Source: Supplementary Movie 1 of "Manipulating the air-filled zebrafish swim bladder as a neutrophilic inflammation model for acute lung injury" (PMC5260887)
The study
The authors use the air-filled swim bladder of transparent zebrafish larvae as an accessible stand-in for the air sacs of the lung. They microinject foreign materials such as bacterial lipopolysaccharide (LPS) into it and examine the response of neutrophils, a type of white blood cell, in the living animal.

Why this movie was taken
It follows individual neutrophils live after LPS injection. A 5-day-old Tg(mpo:GFP/flk1:mCherry) larva, anaesthetised and mounted in agarose, received 50 ng LPS in the swim bladder. Green marks neutrophils; red marks blood vessels, which surround and outline the swim bladder. Single view, spinning-disk confocal, z-stacks of 31 sections 5 µm apart, taken about every 2 min. The printed clock runs from 0 to about 5 h 35 min; filming began 40 min after injection. Scale bar 70 µm. No uninjected or PBS control is shown in this file.

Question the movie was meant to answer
What do neutrophils do in and around the LPS-injected swim bladder over these hours, and where do they move relative to the vessels?

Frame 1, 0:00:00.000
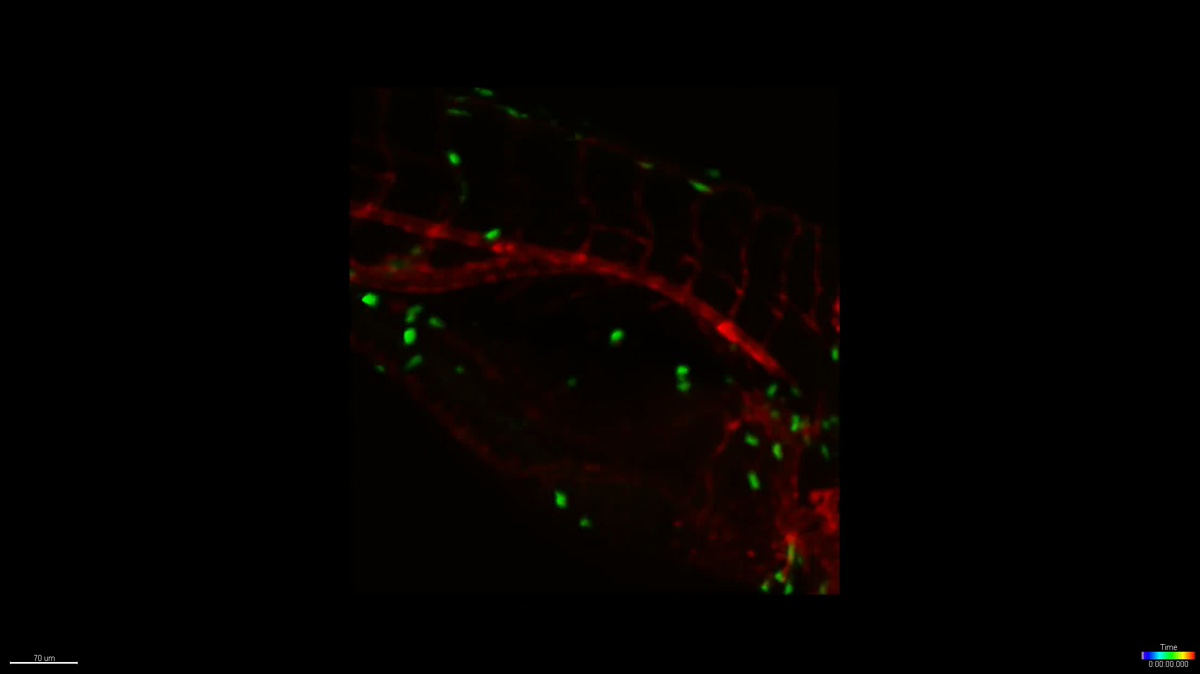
The swim bladder is a gas-filled sac derived from the foregut, whose thin epithelium is wrapped in mesenchyme, smooth muscle and mesothelium (PMC2820434). Like an alveolus, it keeps an air-facing surface that innate immune cells must defend. Here it is the dark oval beneath the large axial trunk vessels, from which fine intersegmental vessels rise between the somites. Below it, the faint ladder of vessels belongs to the gut, so the ventral vessel marks the gut's lower edge, not the bladder's. The vascular tangle at the bladder's deeper, probably anterior, end may be liver. mpo:GFP marks neutrophils, which in larvae patrol tissue as well as blood and crawl by actin-driven motility toward chemokines, lipid mediators and damage signals.

The experiment asks whether LPS in the lumen draws these cells in, and by what routes relative to the vessels. Forty minutes after injection, neutrophils are already gathered at both ends of the bladder, most densely around the tangle. Only about five overlie the bladder itself: a single cell, a touching pair and one or two dim ones.

Early recruitment probably contributes, but resident cells and the response to the needle wound could look the same, and no control is shown. Because the stack appears to be projected, overlying cells could be in the lumen or in the wall.

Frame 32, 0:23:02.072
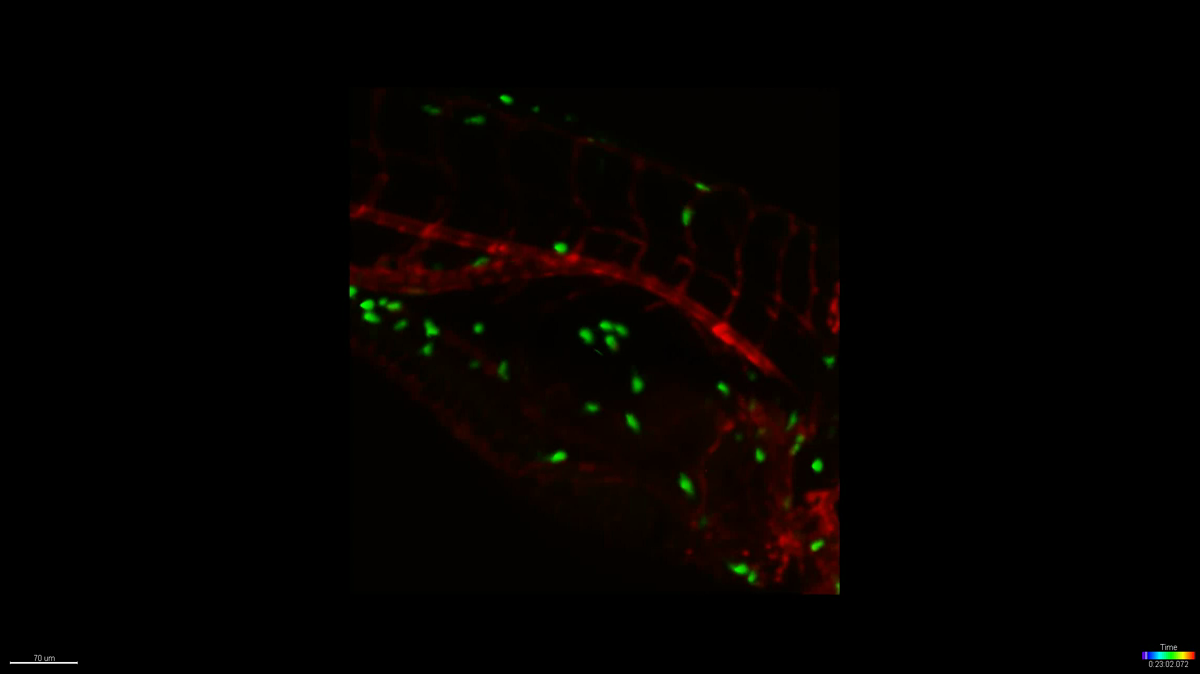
Neutrophils are now accumulating over the bladder itself: the handful there at the start has roughly doubled. The rise is uneven. For about 12 minutes few are added, and one cell near the middle barely moves. By about 16 minutes several more lie between it and the vascular tangle, and by 23 minutes four are grouped near its original site, with others spread below.

At least one newcomer arrives from the dorsal side through tissue. A neutrophil crawling above the trunk vessel at 0:14 overlaps it by 0:17, emerges beneath the roof and joins the central group by 0:21, moving at roughly 15–19 µm/min. It was outside the vessel beforehand, so this favours passage around or across the vessel rather than exit from blood. Others probably crawled in from the bladder's ends, though individual paths are too ambiguous to prove it and cells rising from another depth would look similar. One neutrophil moves up from below the gut's ventral vessel and then stays along it.

LPS sensed by the epithelium or resident macrophages could be releasing chemokines. The grouping might also reflect neutrophil-to-neutrophil relay, such as LTB4 in swarming, but a small, loose cluster doesn't establish that. The vessels keep their layout, and no exit from one is clearly resolved.

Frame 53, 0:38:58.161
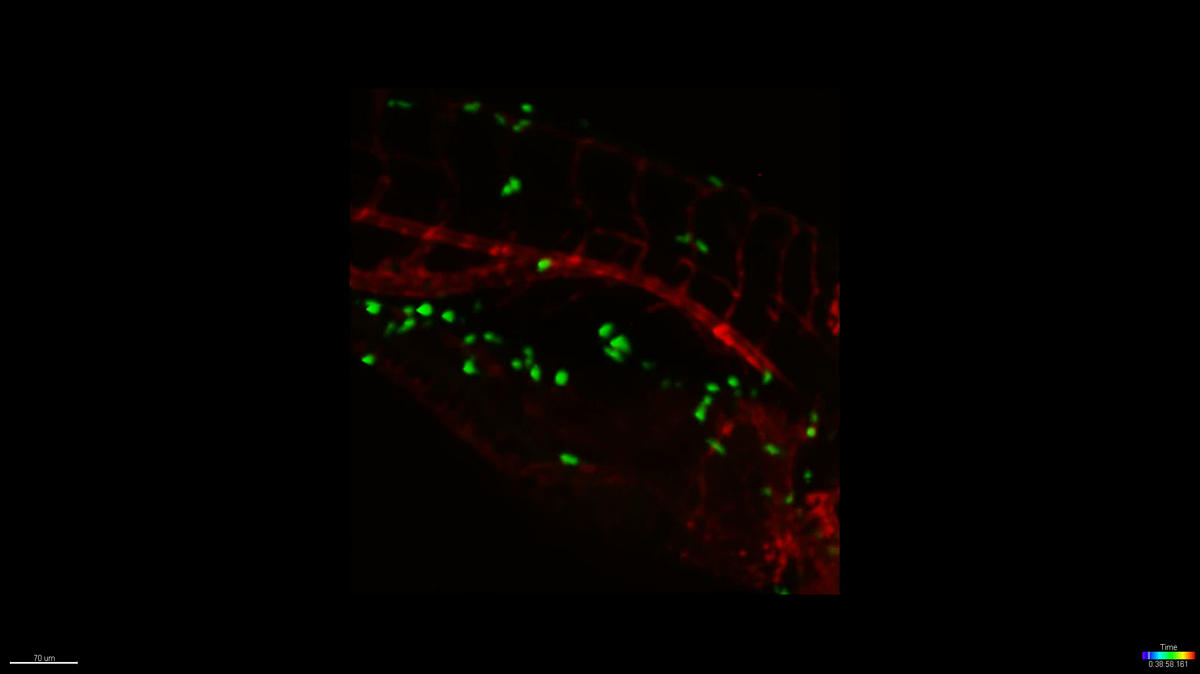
Neutrophils continue to accumulate over the bladder, where their number rises again, from about 8 to 16. Most of the gain lies toward the two ends. A staggered file now reaches from the end opposite the vascular tangle toward mid-bladder, supporting supply from that side. At the other end, neutrophils collect where the bladder meets the tangle as the tangle's lower part empties, possibly by crawling toward the bladder.

The middle gains few cells, and those there redistribute. The four grouped cells separate within a couple of minutes, draw together, loosen again, and by about 35 minutes form a tight clump of roughly three or four touching cells. This repeated regrouping, with members probably exchanging, fits neighbour-to-neighbour signalling or a shared local attractant such as retained LPS or damaged epithelium. The clump is too small to establish swarming, and projection could make separate cells seem to touch. The cells once scattered below it are gone from there.

Movement isn't uniformly inward: one cell lingers at the gut's ventral vessel, and a pair has settled among the somites. A neutrophil overlaps the trunk vessel, but it came from just above, so this isn't evidence of exit.

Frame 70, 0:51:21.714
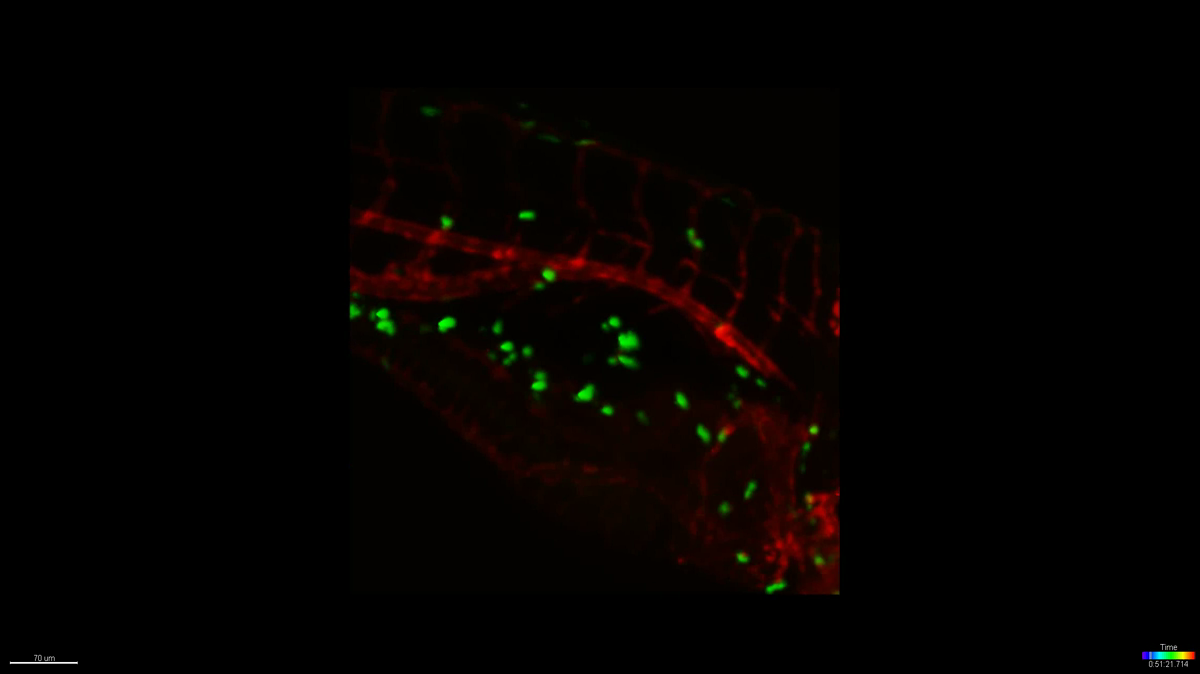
Neutrophils over the bladder are still highly mobile: their central cluster disperses and forms again rather than growing steadily. Within two minutes the clump opens into a row. By 44 minutes about six cells form an arc that slants across the bladder, and by 51 minutes a clump of roughly four or five sits near the original site. Reforming there favours a localized attractant, perhaps retained LPS or damaged epithelium, though neighbour signalling such as LTB4 could still pull cells together. The arc might trace a surface or fold of the wall, but projection hides depth.

The file from the end opposite the tangle now reaches beneath the clump, consistent with continued supply. Near the tangle, the bladder junction thins while cells reappear lower down, so traffic there isn't simply toward the bladder.

The long-resident neutrophil leaves the ventral vessel after about 46 minutes. The somite pair splits, and one member apparently crawls down to the trunk vessel, lingers, then moves back dorsally. This looks like perivascular patrolling, without clear vessel entry or exit.

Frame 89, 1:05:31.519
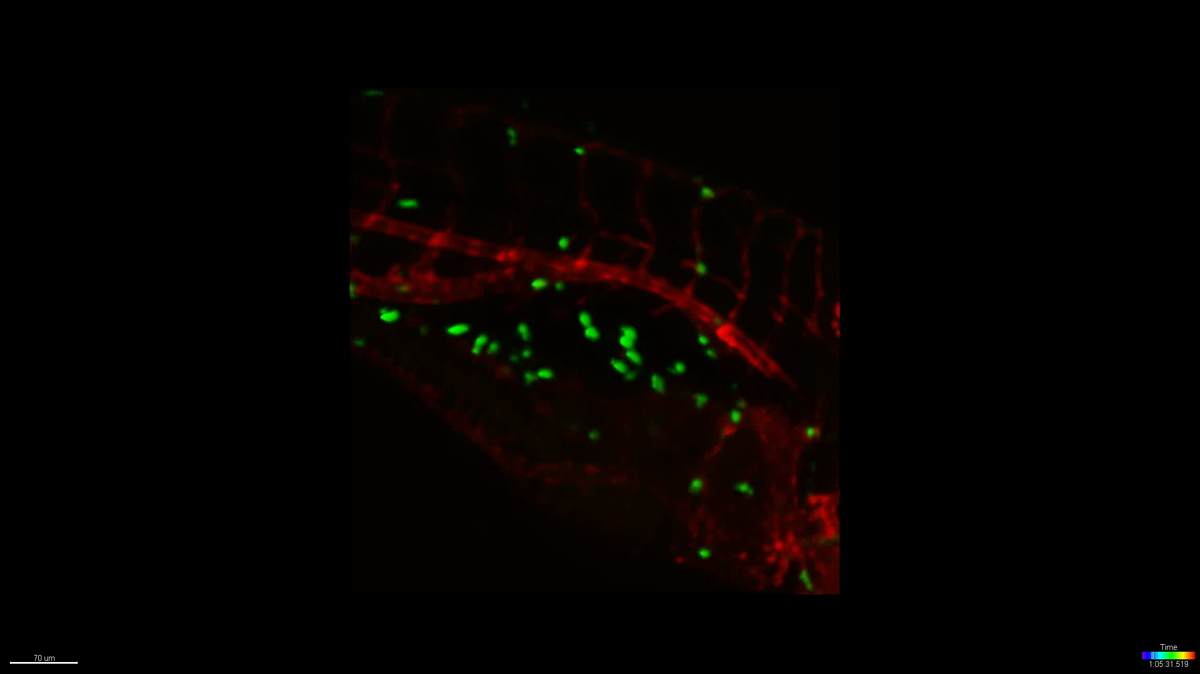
Neutrophils continue to assemble and loosen around the same mid-bladder site, now with likely supply from both ends. The cluster opens, draws into an oblique row by about 57 minutes, packs into roughly five cells by 60, then loosens into a chain angled toward the vascular tangle. Cells near the bladder-tangle junction shift inward and upward as that junction thins, while the file from the opposite end extends along mid-bladder. Overall numbers there rise little, so redistribution dominates, consistent with transient neighbour signals over a lasting local cue, though neither is measured here.

Vessels appear to serve as crawling routes. Two neutrophils line up along one intersegmental vessel, then separate dorsally and ventrally. Another apparently crosses the trunk vessel and returns dorsally. Staying nearby for minutes argues against free flow, but projection cannot separate crawling on the outer wall from adhesion inside, so exit remains unproven. A neutrophil beneath the trunk vessel barely moves, showing that motility varies between cells.

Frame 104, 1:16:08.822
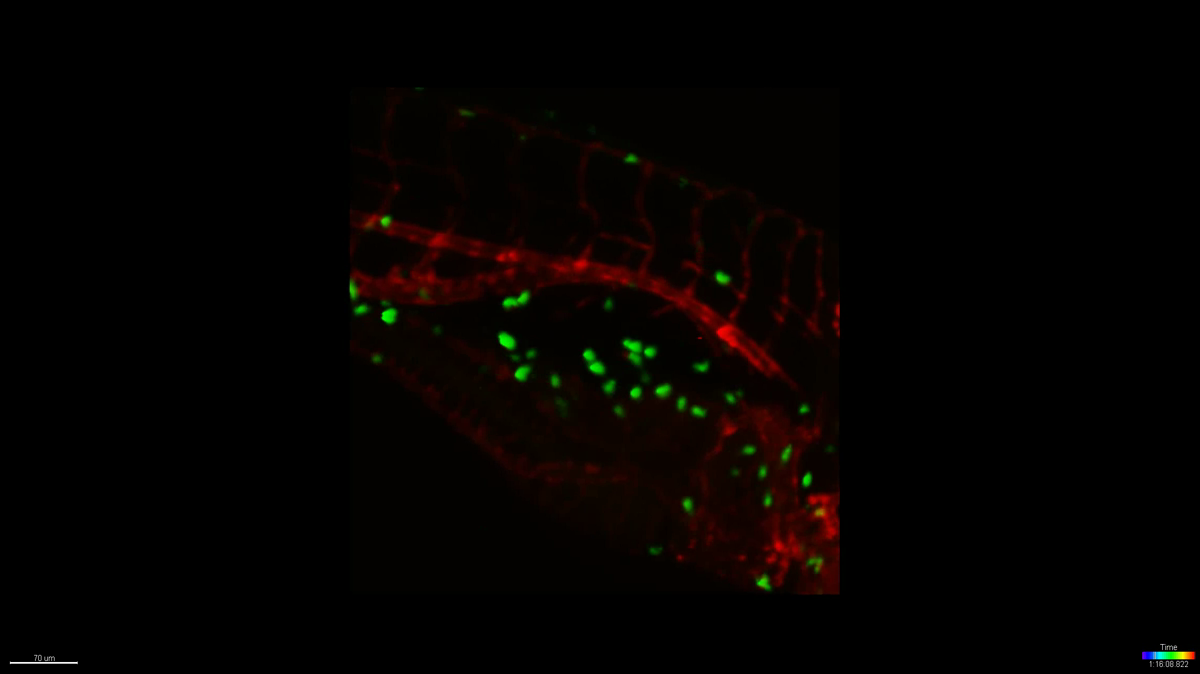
Neutrophils over the bladder complete another gather-and-release cycle without an obvious rise in number. The mid-bladder cells split into upper and lower groups, pack into about four or five touching cells by 1:12, then loosen within four minutes into a scattered group trailing toward the vascular tangle. This repetition fits a brief, self-limiting neighbour signal, perhaps LTB4, although colliding cells in a confined space could look similar. The file from the opposite end thins as some members dim, probably moving deeper.

More neutrophils now occupy the tangle, where they may be arriving or redistributing. One below the bladder crawls slowly toward it before fading.

One neutrophil crosses the trunk vessel from its dorsal side, reaches the bladder roof and meets another cell. That partner is probably the one I described as barely moving, so its arrest was temporary. The crossing cell started outside the vessel, so this suggests recruitment through tissue rather than exit from blood. Another leaves an intersegmental vessel for the adjacent somite, so movement remains multidirectional.

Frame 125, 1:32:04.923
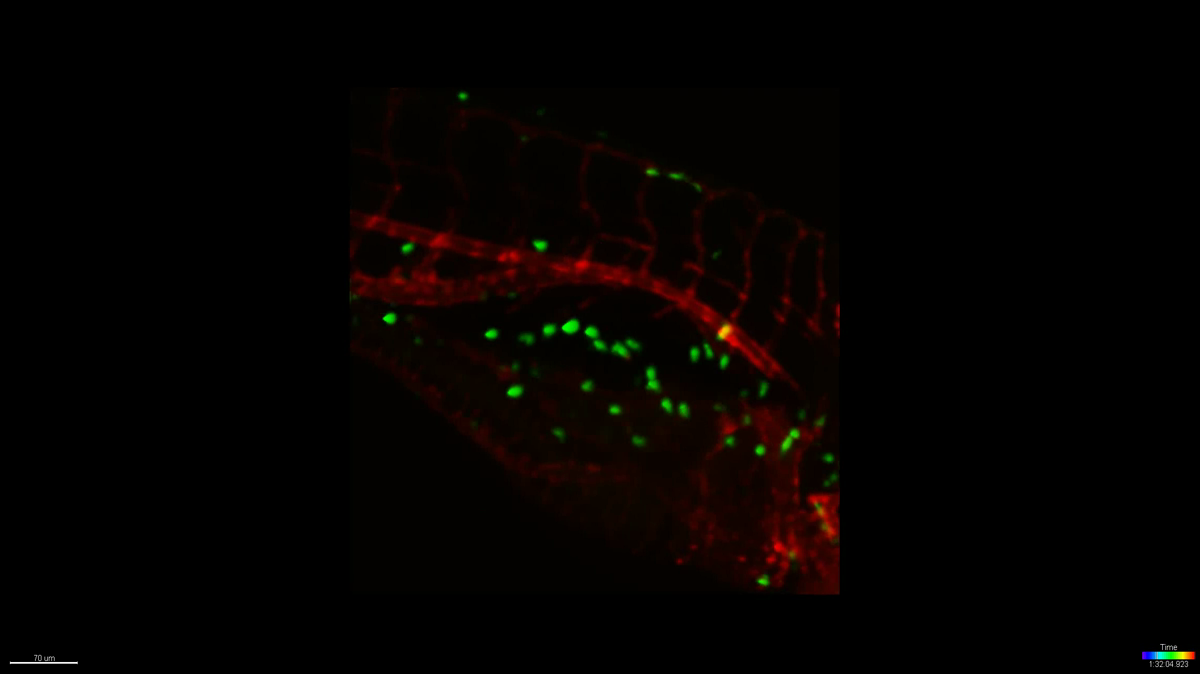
Neutrophils over the bladder regroup again, but this time the cycle ends in a spread-out line rather than a clump. About five cells pack at mid-bladder near 1:21 and then separate. By 1:32 a dozen or so form an arch that runs beneath the bladder roof and slopes toward the vascular tangle. Numbers change little. Dispersal suggests the clustering cue has faded, while the shared line may mean cells are crawling along a surface of the wall, though projection cannot confirm that.

One neutrophil climbs the tangle's edge to the bladder junction as the lower tangle empties, supporting supply from that end.

Traffic at the trunk vessel runs both ways. A cell from the bladder roof, probably one of the pair, crosses dorsally in roughly five minutes, so arrival there doesn't commit a neutrophil to staying. Meanwhile the somite cell crawls dorsally, reverses, and descends to overlap the trunk vessel. It came from tissue, so this could be perivascular contact or entry, but it isn't exit from blood.

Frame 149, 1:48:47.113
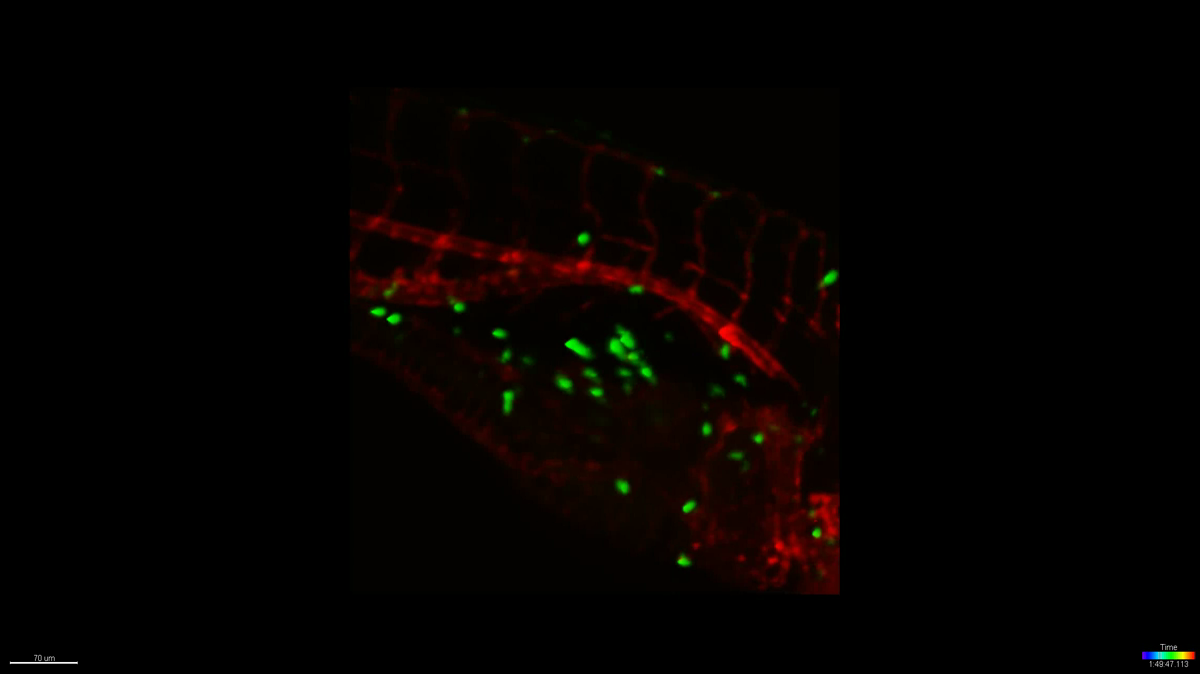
Neutrophils scatter from the arch and then reconverge, so my inference that the clustering cue had faded was premature. By 1:37 they are dispersed. At about 1:43 they form separate upper and lower groups, and by the current frame roughly half a dozen or more pack beneath the roof at mid-bladder as the area below clears. Repeated return there fits a lasting local attractant, probably amplified by neighbour signals.

The neutrophil overlapping the trunk vessel leaves within two minutes as bright cells appear on the bladder side. It may have crossed through tissue, but blood carrying it off isn't excluded. Farther along, a dorsal neutrophil and one from the roof meet at this vessel near 1:41. One then emerges dorsally, but overlap hides whether they traded sides.

Not every neutrophil answers the bladder cue. One climbs steadily from the tangle's edge into the somites at roughly 10 µm/min, a crawling speed, while others lie in tissue below the bladder as the junction thins.

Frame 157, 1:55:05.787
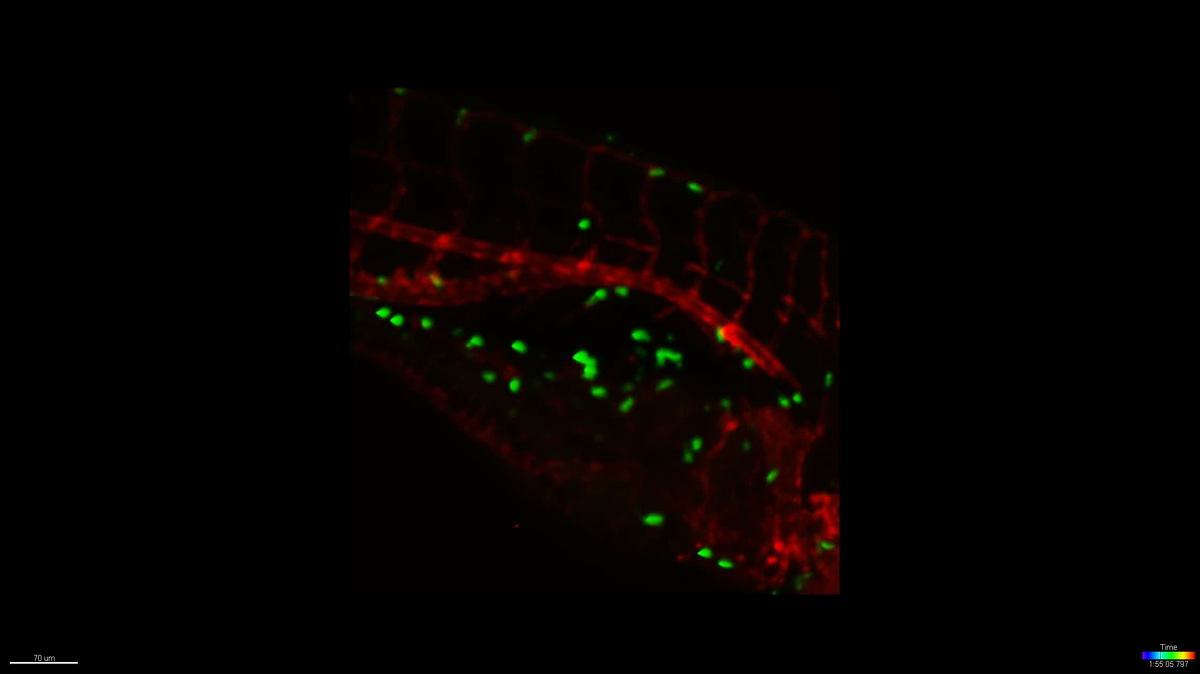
Neutrophils over the bladder release the packed group again and re-form as two small ones, with no clear gain in number. The group opens within three minutes and cells spread from the roof to mid-bladder. By 1:55 a neighbour touches a bright neutrophil (or tight pair) that had barely moved, while two or three cells gather nearer the vascular tangle. Two assembly points weaken my case for one fixed attractant. A slow cell acting as a local signal source would also fit, but so would chance contact.

Under the roof, two neutrophils settle against the trunk vessel without crossing. Farther along, one creeps up from the bladder side at roughly 3 µm/min and overlaps this vessel, so it comes from tissue, not blood.

Below, neutrophils move away from the bladder: two crawl down and inward along the tangle's lower edge at about 7–8 µm/min, and a third reverses toward it. The tangle may offer competing cues or simply a patrol route. A pair at the opposite end stays almost still.

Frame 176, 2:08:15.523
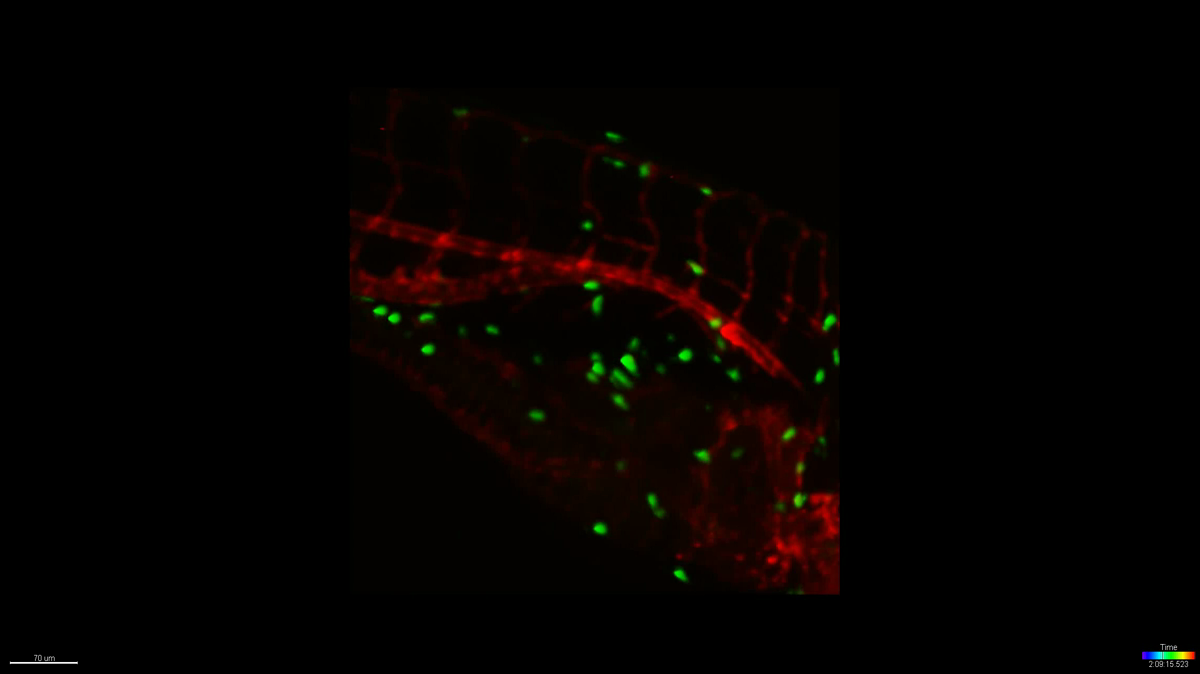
Neutrophils over the bladder now gather around one nearly stationary cell, which favours a cell-centred cue over the fixed site I proposed. The bright neutrophil (or overlapping pair) from before apparently crawls about 35 µm toward the tangle in under four minutes, then stays put for roughly ten. Neighbours approach, part and return until about five surround it. In other zebrafish wounds, a "pioneer" neutrophil can seed a swarm (PMC8298094), but here the group remains small and loose, and the cell may simply have stopped at trapped LPS. Meanwhile the bladder as a whole holds fewer neutrophils, about 14 instead of 17, so local gathering doesn't mean net recruitment.

The roof pair splits. One member apparently crosses the trunk vessel dorsally by about 2:02 and reaches the base of an intersegmental vessel, while the other lingers along the vessel's ventral side, where a third climbs to join it. The creeping cell farther along holds its contact for the whole interval, consistent with perivascular adhesion rather than free flow.

Below, one neutrophil heads ventrally away from the bladder at roughly 9 µm/min as another moves up toward it, so recruitment still isn't one-way.

